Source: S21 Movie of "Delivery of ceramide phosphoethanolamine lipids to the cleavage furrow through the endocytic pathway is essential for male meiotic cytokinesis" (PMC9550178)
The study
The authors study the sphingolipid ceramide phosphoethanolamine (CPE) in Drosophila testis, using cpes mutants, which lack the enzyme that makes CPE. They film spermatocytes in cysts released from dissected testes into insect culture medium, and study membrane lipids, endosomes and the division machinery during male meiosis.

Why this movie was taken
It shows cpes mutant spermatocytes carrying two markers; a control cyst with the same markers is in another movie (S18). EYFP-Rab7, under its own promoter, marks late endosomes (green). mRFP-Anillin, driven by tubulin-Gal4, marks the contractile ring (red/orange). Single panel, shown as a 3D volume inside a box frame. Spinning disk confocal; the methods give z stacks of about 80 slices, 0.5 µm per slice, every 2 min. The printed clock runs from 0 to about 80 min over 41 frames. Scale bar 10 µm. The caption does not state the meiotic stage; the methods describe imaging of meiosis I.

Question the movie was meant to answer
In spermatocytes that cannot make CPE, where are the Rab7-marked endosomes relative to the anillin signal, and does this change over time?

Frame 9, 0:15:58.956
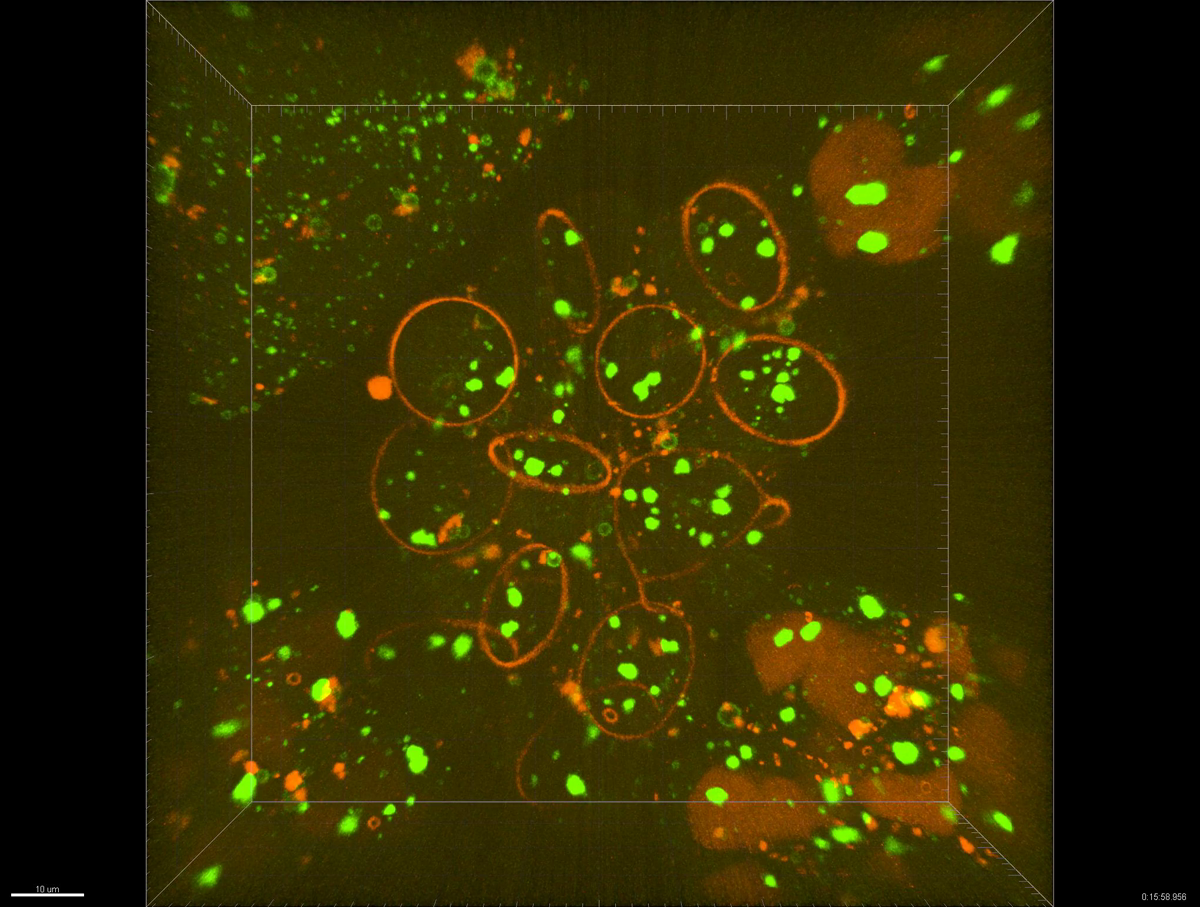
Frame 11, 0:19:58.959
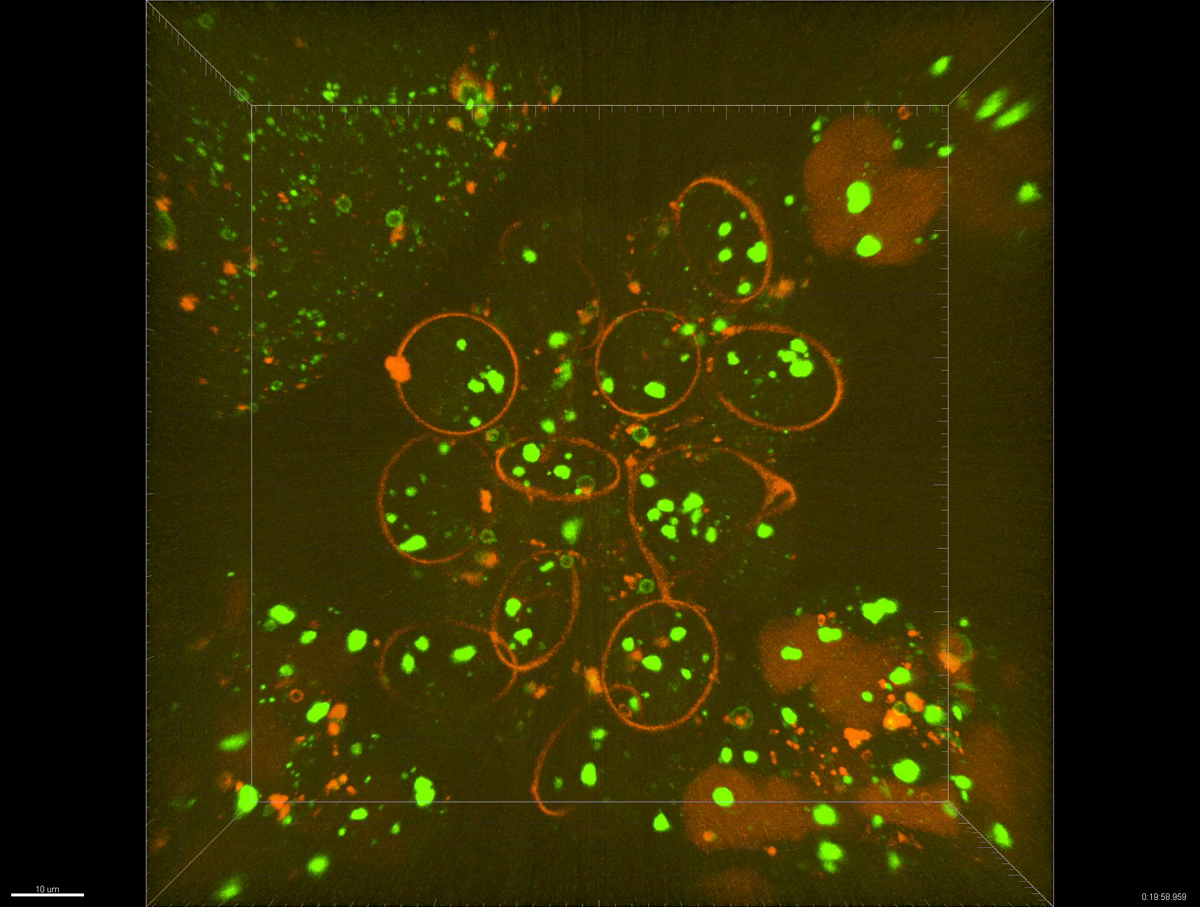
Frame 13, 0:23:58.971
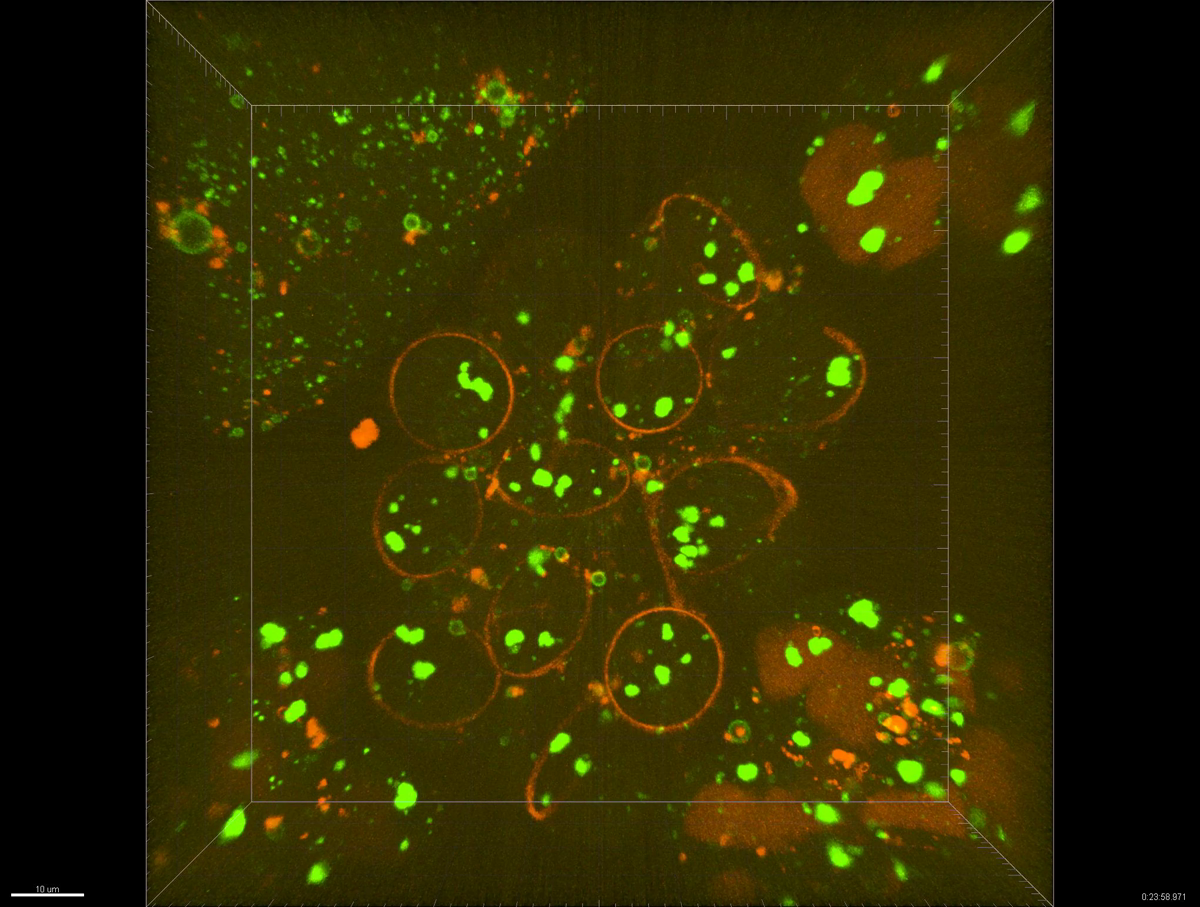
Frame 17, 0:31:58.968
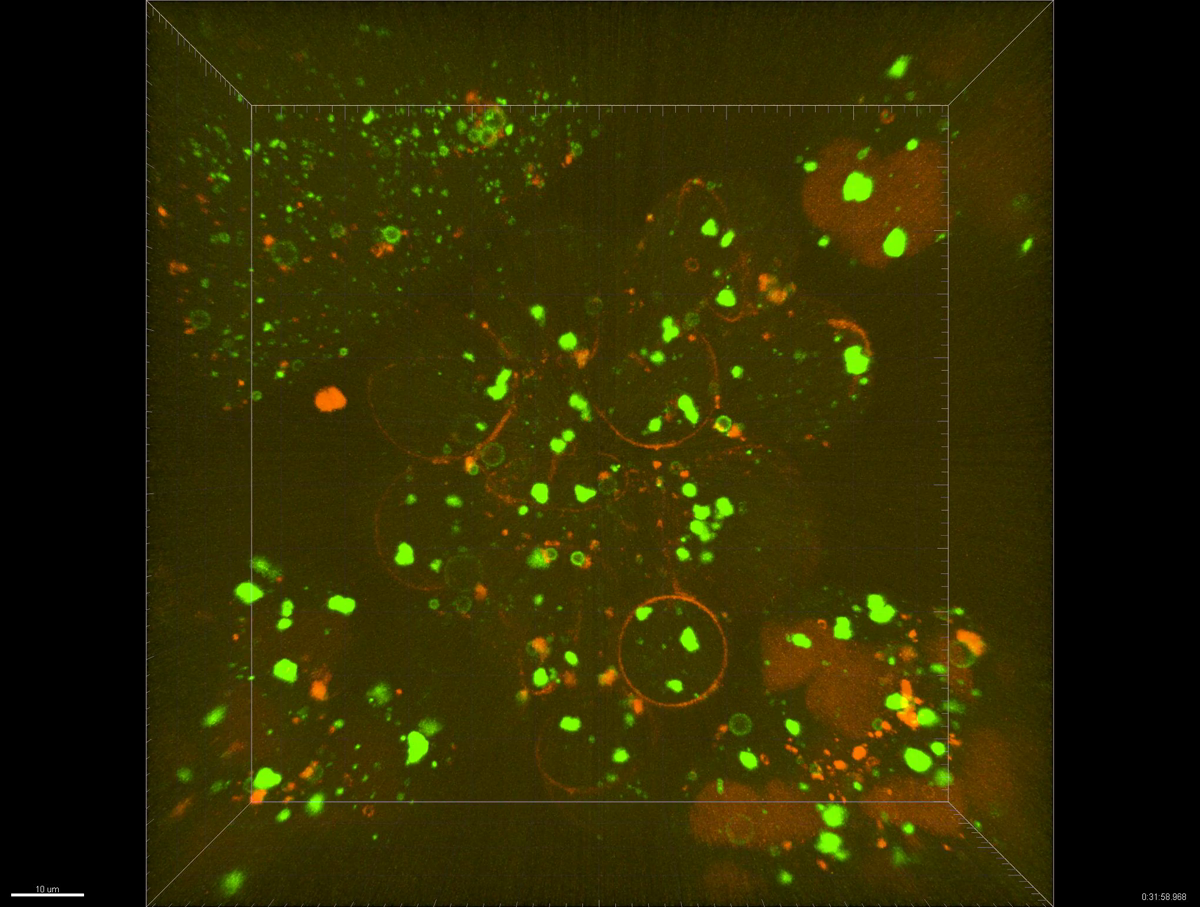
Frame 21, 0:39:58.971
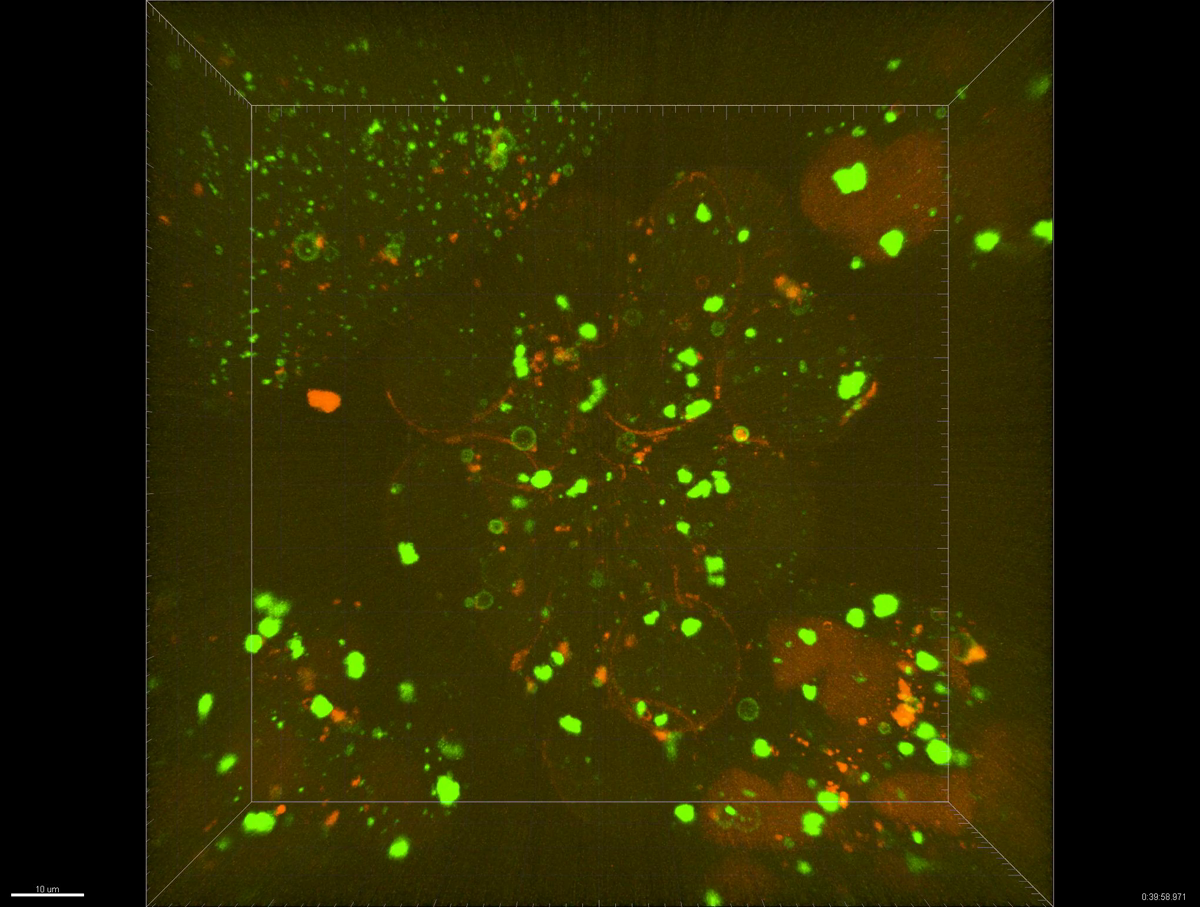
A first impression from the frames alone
Rings of different ages fail over a similar window, as if failure follows a shared cyst clock more than ring age. Seen: leading rings were closed by about 8 min and were lost or relaxed between about 20 and 32 min. The lower-left ring closed only at about 24 min, yet it widened and vanished by about 32 min with hardly any constriction. The ring below the right-hand cell closed at about 16 min and opened only after 32 min. Inference: if poor anchoring made each ring fail after a fixed time or amount of constriction, the lower-left ring should have lasted longer. Its short life suggests that a signal shared through ring canals, such as the end of the cytokinesis-permissive period, ends maintenance together. The lower ring is the partial exception. This would separate a defect in ring speed (too slow before the window closes) from a defect in ring strength.

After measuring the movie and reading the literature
Division rings mostly fail in age order
In one cyst of fly sperm-precursor cells lacking a membrane lipid, rings that form earlier mostly also fail earlier (49 of 59 comparable pairs among 12 rings), which argues against one clock ending all rings together, although two late rings pull the estimate in opposite directions.

First, the limits. No movie carries a reporter or perturbation that tests a clock, so the cause is untested. Only timing can be compared, in one anillin cyst and one myosin cyst, with many rings read by eye.

Spermatocytes of a cyst divide nearly, not exactly, together. In this cpes cyst the first anillin rings are present at 0-2 min and the last appear near 14 min. The first reader saw a late lower-left ring vanish with its elders and proposed a clock shared through ring canals.

The individual facts are mostly right. Leading rings lose half their anillin at about 22-24 min. The lower-left ring is faint, closes by 20-22 min (not 24), barely constricts and is gone at 30 min. The lower ring stays taut until about 32 min, then widens.

The generalisation is weaker than it looked. Across twelve rings, 49 of 59 comparable pairs fail in the order they formed, 6 reverse and 4 tie. The slope of failure on formation is 0.76 (interval 0.32-1.20), which excludes the pure cyst clock's zero and includes an age timer's one. But two late rings carry much of this, in opposite directions. In the half-peak measure of nine rings, slope 0.44, dropping the lower ring gives 0.25 and dropping the lower-left ring gives 0.73. The seven later-forming rings alone give 0.38 +/- 0.43. This movie by itself therefore cannot separate an age timer from a partly shared schedule.

The other mutant movies lean towards cell-by-cell timing. In S3, seven myosin rings form over 25 min and break over 32 min, slope 1.06. The latest forms as the first begins to open, yet lasts 31 min, within its cyst-mates' 21-36 min. Without that ring the slope is 0.95 +/- 0.61, so it decides the case. In S9 the central-spindle marker, not the ring, comes and goes in the same order: 1.01 for 11 cells at one threshold; at the other 0.48, or 1.10 without one overlapped cell. S6 showed no correlation in seven cells.

The source paper already reports rings that assemble, barely constrict, disengage and disappear early, with a furrow minimum near 24 min. Figs 7 and 8 show the same markers only as single time points. The nearest other paper opened, on COPII-depleted spermatocytes, describes the same kind of ring detachment and regression. What is left is a small timing comparison within cysts. The short-lived ring, which began as a faint arc, may simply have been poorly built; that is inference. A weak pull between cyst-mates remains possible and untested.

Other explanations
1. Shared cyst clock ends ring maintenance everywhere (the first reader). For: R11; half-peak without R10, slope 0.25 with failure SD 2.0 min. Against: R10 fails 6-22 min after every other ring; slope above 0 on 12 rings; ring G in S3 outlasts its cyst-mates. About 8% as the dominant cause.

2. Mixed: own timer plus weak convergence, so late cells get less time. For: nearly all main-movie slopes lie between 0 and 1; adding 2 min read error lowers 0.76 only to 0.69, so error alone does not explain the shortfall. Against: late lifetimes not clearly shorter (p 0.16), S3 slope about 1, early formation is censored. About 18%.

3. R11 is simply a poor ring. For: arc-first assembly beside R8, peak about 35 grey levels against about 56-110 for the other well-fitted rings. Against: depth dimming cannot be separated, and its loss is real. Likeliest reading of that one ring, about 60%, untested.

4. Bleaching or photodamage acting on all cells from time zero. For: initial background drop. Against: background flat later, R10 bright to about 32 min, losses ordered. About 4%.

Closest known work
- PMC9550178 (source; opened). Same: premature loss of cpes rings, regression about 24 min into furrowing. Differs: cyst-mates are not compared in what I read.
- PMC11050551 (nearest other paper; opened at passages). COPII/Sar1-depleted fly spermatocytes: rings form, furrowing stops, rings leave the membrane, furrows regress. Same failure type. Differs: gene; no cyst-wide timing in the passages read.
- PMC5957430 (opened at passages). Wild-type cysts pass through meiosis I and II almost synchronously. Same: small stagger. Differs: kinetochores, no ring failure.
- PMC8870657 (review; opened at passages). Cysts divide in synchrony and ring canals may share signals. Differs: no ring-failure timing.
- Two searches on the cytokinesis-permissive period gave no direct match; titles and abstract openings only.
LEFT AS NEW: only the ring-by-ring comparison of formation and failure within a cyst, 12 rings here and 7 in S3.

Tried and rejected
- Bleaching as the cause: background nearly flat after frame 5, R10 stays bright.
- Fixed grey threshold: unfair to faint R11; reported (0.23 +/- 0.20 with, 0.58 +/- 0.20 without R11).
- Ellipse fits for R9, R12 and for S3 rings A, B, C: lost on edge-on or crossing rings; eye-read instead, about 2 min error assumed.
- Shorter life of late rings: tested, p 0.16 with 12 rings, not shown.
- S9 at 50% threshold: flat slope traced to cell h (0.48 with, 1.10 without).
- S6: crowded, 7 cells, no correlation.
- S18 control: rings too faint.

